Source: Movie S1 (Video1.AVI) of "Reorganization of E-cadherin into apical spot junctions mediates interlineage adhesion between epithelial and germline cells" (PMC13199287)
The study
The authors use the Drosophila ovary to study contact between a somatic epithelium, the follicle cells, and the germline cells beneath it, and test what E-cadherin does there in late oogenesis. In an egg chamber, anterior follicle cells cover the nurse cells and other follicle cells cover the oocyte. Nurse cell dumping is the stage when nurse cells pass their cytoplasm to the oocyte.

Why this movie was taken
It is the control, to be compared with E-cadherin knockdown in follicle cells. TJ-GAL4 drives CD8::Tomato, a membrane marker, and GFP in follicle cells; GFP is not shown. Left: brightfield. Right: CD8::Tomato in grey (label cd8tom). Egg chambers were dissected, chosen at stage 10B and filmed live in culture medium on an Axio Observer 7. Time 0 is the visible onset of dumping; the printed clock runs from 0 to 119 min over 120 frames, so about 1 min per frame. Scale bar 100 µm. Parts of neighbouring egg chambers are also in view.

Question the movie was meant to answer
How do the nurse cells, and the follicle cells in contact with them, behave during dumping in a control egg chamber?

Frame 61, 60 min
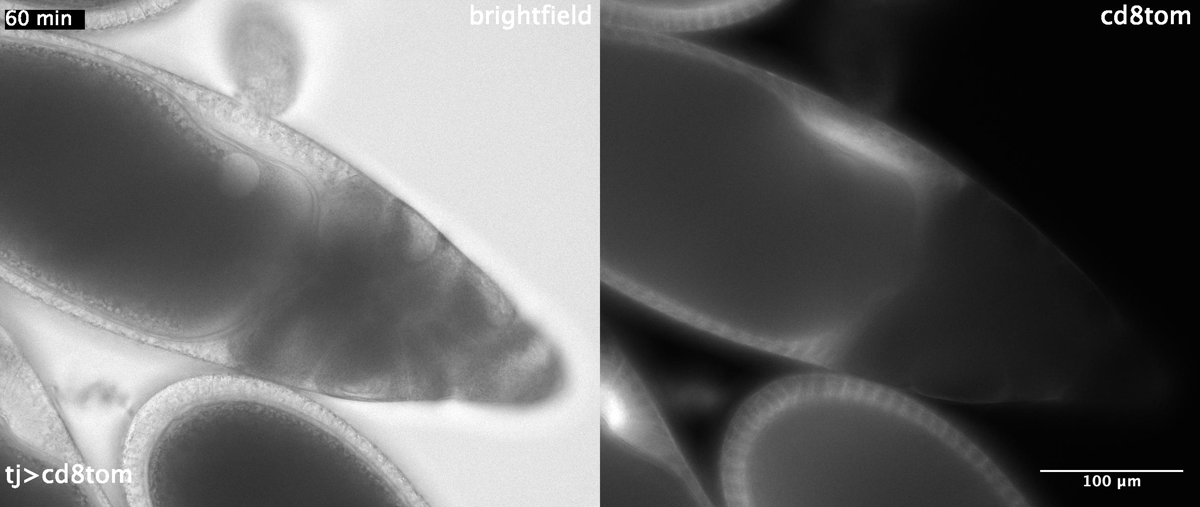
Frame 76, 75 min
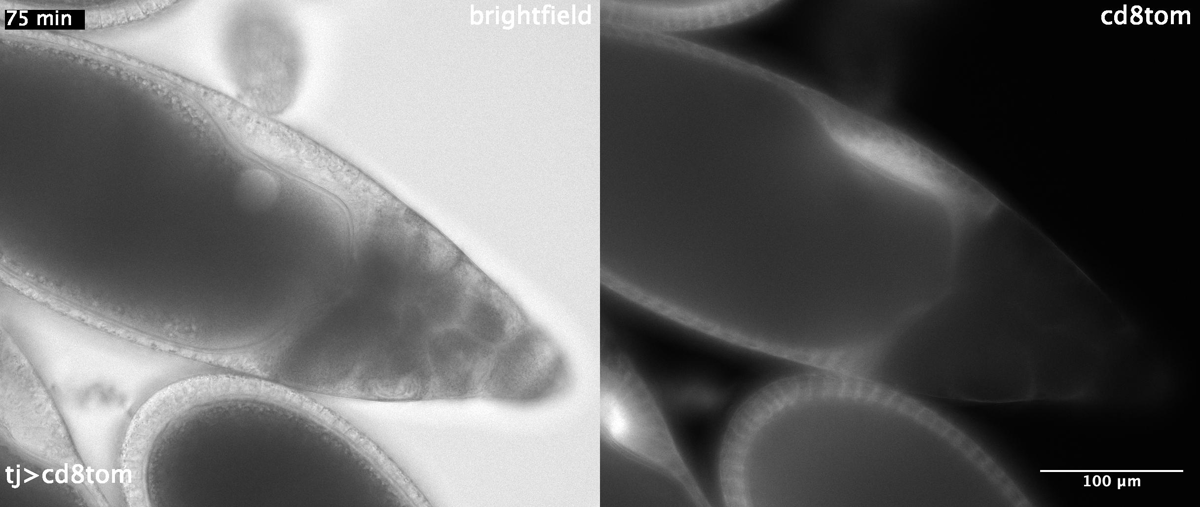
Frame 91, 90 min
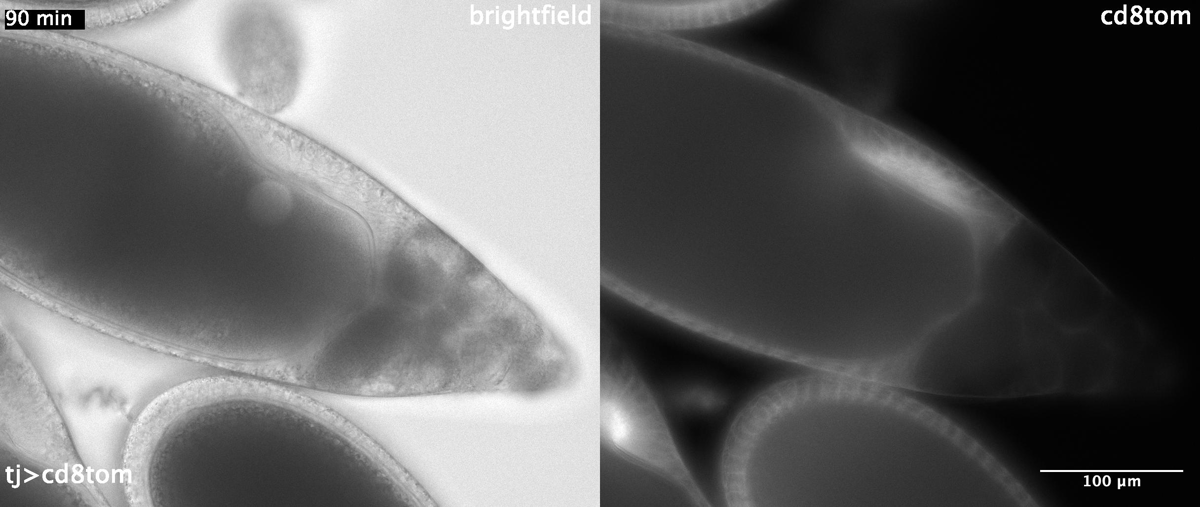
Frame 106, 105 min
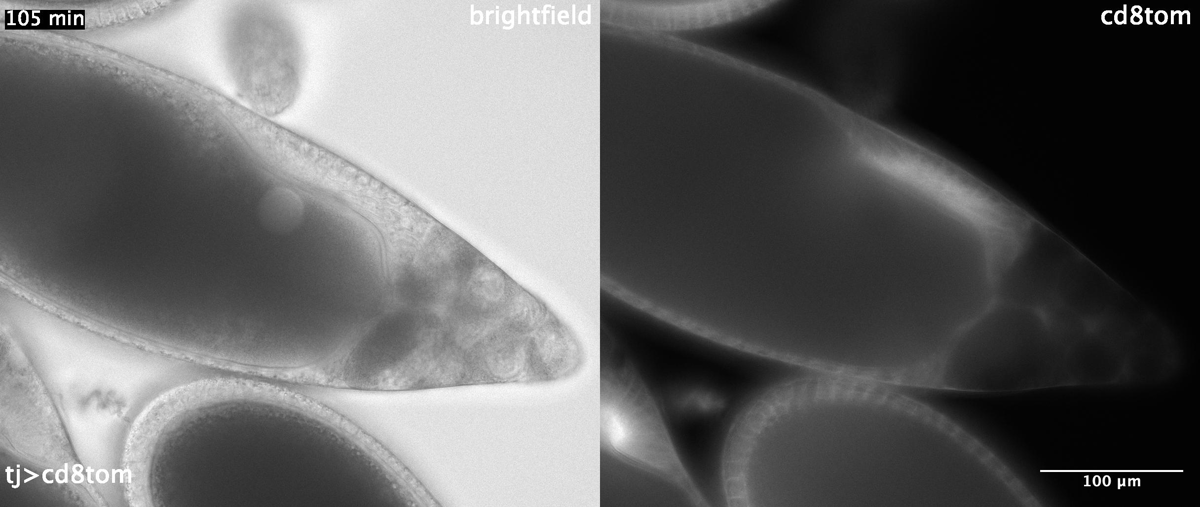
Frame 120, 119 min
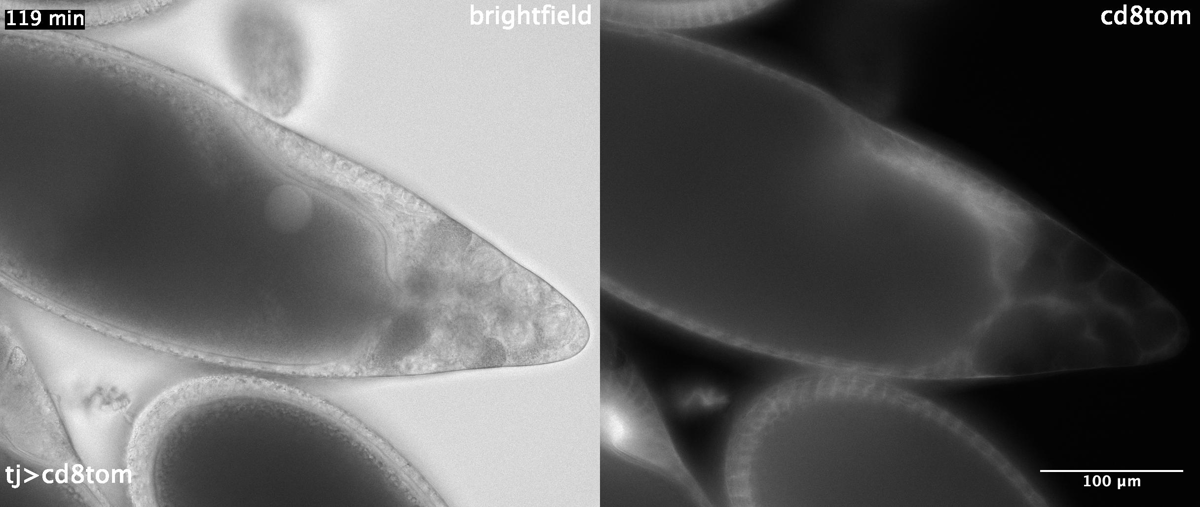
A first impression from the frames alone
A compact dense body appears at the dorsal flank of the emptying cluster, weakens, darkens again and disappears. Seen: when most nurse cells here are already pale, a small, sharply bounded dense profile is present at frame 99. It is weaker at 103 to 106, compact and dark again at 109, and gone by 113. A simple one-way emptying cell should only fade. Inference: a nurse cell remnant may briefly refill by flow between nurse cells, or contract and concentrate its cytoplasm, or roll through focus. Known: non-monotonic, back-and-forth flow between nurse cells has been described in the contractile phase of dumping in other work. The notes do not describe this body, and it could mean that transfer within the cluster continues after the oocyte face has nearly stopped.

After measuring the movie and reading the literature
Cytoplasm rocks every five minutes in emptying cell
The dark body that seemed to fade and return in an emptying fly nurse cell is one phase of a rhythm, in which remaining cytoplasm darkens first one end and then the other of one nurse cell profile about every five minutes, as would be expected from the contraction waves already known to finish nurse cell emptying.

What could not be tested comes first: there is no myosin marker, no z-stack and no second control chamber. Cause, volume and generality are therefore inferred, and the count below is for one cell profile in one movie.

Late in dumping, the first reader saw a dark body at the dorsal flank, present at frame 99, weaker at 103-106, dark at 109 and gone by 113. The body is real, but the sampled stills hid its pattern. Frame by frame the dark cap beside the follicle cell wedge appears at 94, 99, 104-105, 109 and again at 114-115. Between these times a similar patch stands at the anterior end of the same profile. From frame 71 to 120 the two ends darken ten times each and alternate in 19 of 19 transitions, or 17 of 18 with a stricter threshold. The difference between the ends has significant power at 4-6.5 min (p = 0.0002), while mean density of the whole profile changes about a quarter as much as either end. This favours displacement of residual cytoplasm within one cell over repeated filling and emptying.

Several measurements limit this. The whole-profile rhythm is borderline (p = 0.085), so a small exchange with neighbours remains possible. The anterior patch lies near a membrane. The Tomato outline did not follow the dark mass quantitatively. Direction of travel is not resolved, so I claim rocking and not rotation. Part of the material leaves the plane.

It is not an imaging fault. Rhythm is found in 24 of 74 cluster boxes late but in 1 of the same 74 early, and in 1 of 216 oocyte boxes. Outside the dorsal profile, 10 of 59 boxes pass a false-discovery limit; seven hand-placed boxes did not.

The best explanation is the known wave phase of dumping. PMC10659369 states that actomyosin waves begin after nurse cells have passed on most of their volume, strengthen gradually, deform the cells and travel at about 0.3 um/s. The spacing and timing here imply 0.2-0.25 um/s. The original 2021 paper could not be opened.

The knockdown chamber shows no rhythm (1 of 61 boxes), while an artificial one added to it is detected. This is a lead only: one chamber, dumping incomplete, and the paper reports blocked ring canals in about 90 % of such chambers.

The source paper does not mention or plot the rhythm in the text and figures examined. The finding is a genuine but expected behaviour. It does not show that transfer within the cluster continues after the oocyte face has nearly stopped.

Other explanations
1. Refilling from neighbours by back-and-forth flow. For: the anterior patch is near a membrane, so the ends could be two cells exchanging cytoplasm; borderline whole-profile rhythm (p = 0.085); the first reader says such flow is described (not checked). Against: outline in Tomato suggests one compartment; the mean varies about a quarter as much as the ends. About 10 % as the main cause; a minor share is not excluded.
2. One-off contraction that concentrates cytoplasm. Against: repeated, and the dark patch changes ends. Contraction as driver is the best explanation; simple concentration about 3 %.
3. Passive rolling of the remnant through focus. For: single plane, dark area varies within the cycle, no z-stack. Against: the cell stays in place and the rhythm lasts about 50 min. About 6 %.
4. Artefact (focus cycling, lamp, drift). Against: background, oocyte and neighbour do not oscillate at this size; phases differ across the cluster. Sharpness of the neighbour declines late, but one way. About 1 %.

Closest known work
PMC10659369 (opened) is the nearest: actomyosin waves appear in nurse cells after most volume is transferred, are required to finish dumping, strengthen gradually with greater cell deformation, and travel at about 0.3 um/s. Same: stage, gradual late onset, deformation, speed scale. Differs: myosin is imaged. Left over here: only a label-free, roughly 5 min end-to-end alternation in one profile, which I did not find in the passages read.
Imran Alsous et al. 2021 (cited by both papers; origin of the two-phase model): not opened; the id I tried is not in the open collection. It may show these deformations.
PMC12915960 (opened by keyword): nuclear positioning in nurse cells; no passage on waves returned.
PMC13622435 (search opening only): waves in oocyte streaming, another cell.

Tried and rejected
A 7-frame high-pass gave a peak near 4.5-5 min even in background; periods are therefore from polynomial detrending with surrogates. High-pass maps of Video2 picked up clock digits and a neighbour; replaced by masked tests with an injected control. Seven hand-placed boxes elsewhere in the cluster: 0 of 7 had a significant rhythm in the 4-6.5 min band, so the wider rhythm rests on the grid test. Dark-area and total-density traces had no significant period. Travel direction: I first read posterior-to-anterior movement by eye; the count does not support it, so it is dropped. Tomato centroid: negative. Tomato-brightfield correlation 0.47 at the posterior end but 0.24 at the anterior end, no null test; not used as proof. One grid script failed and was rerun.

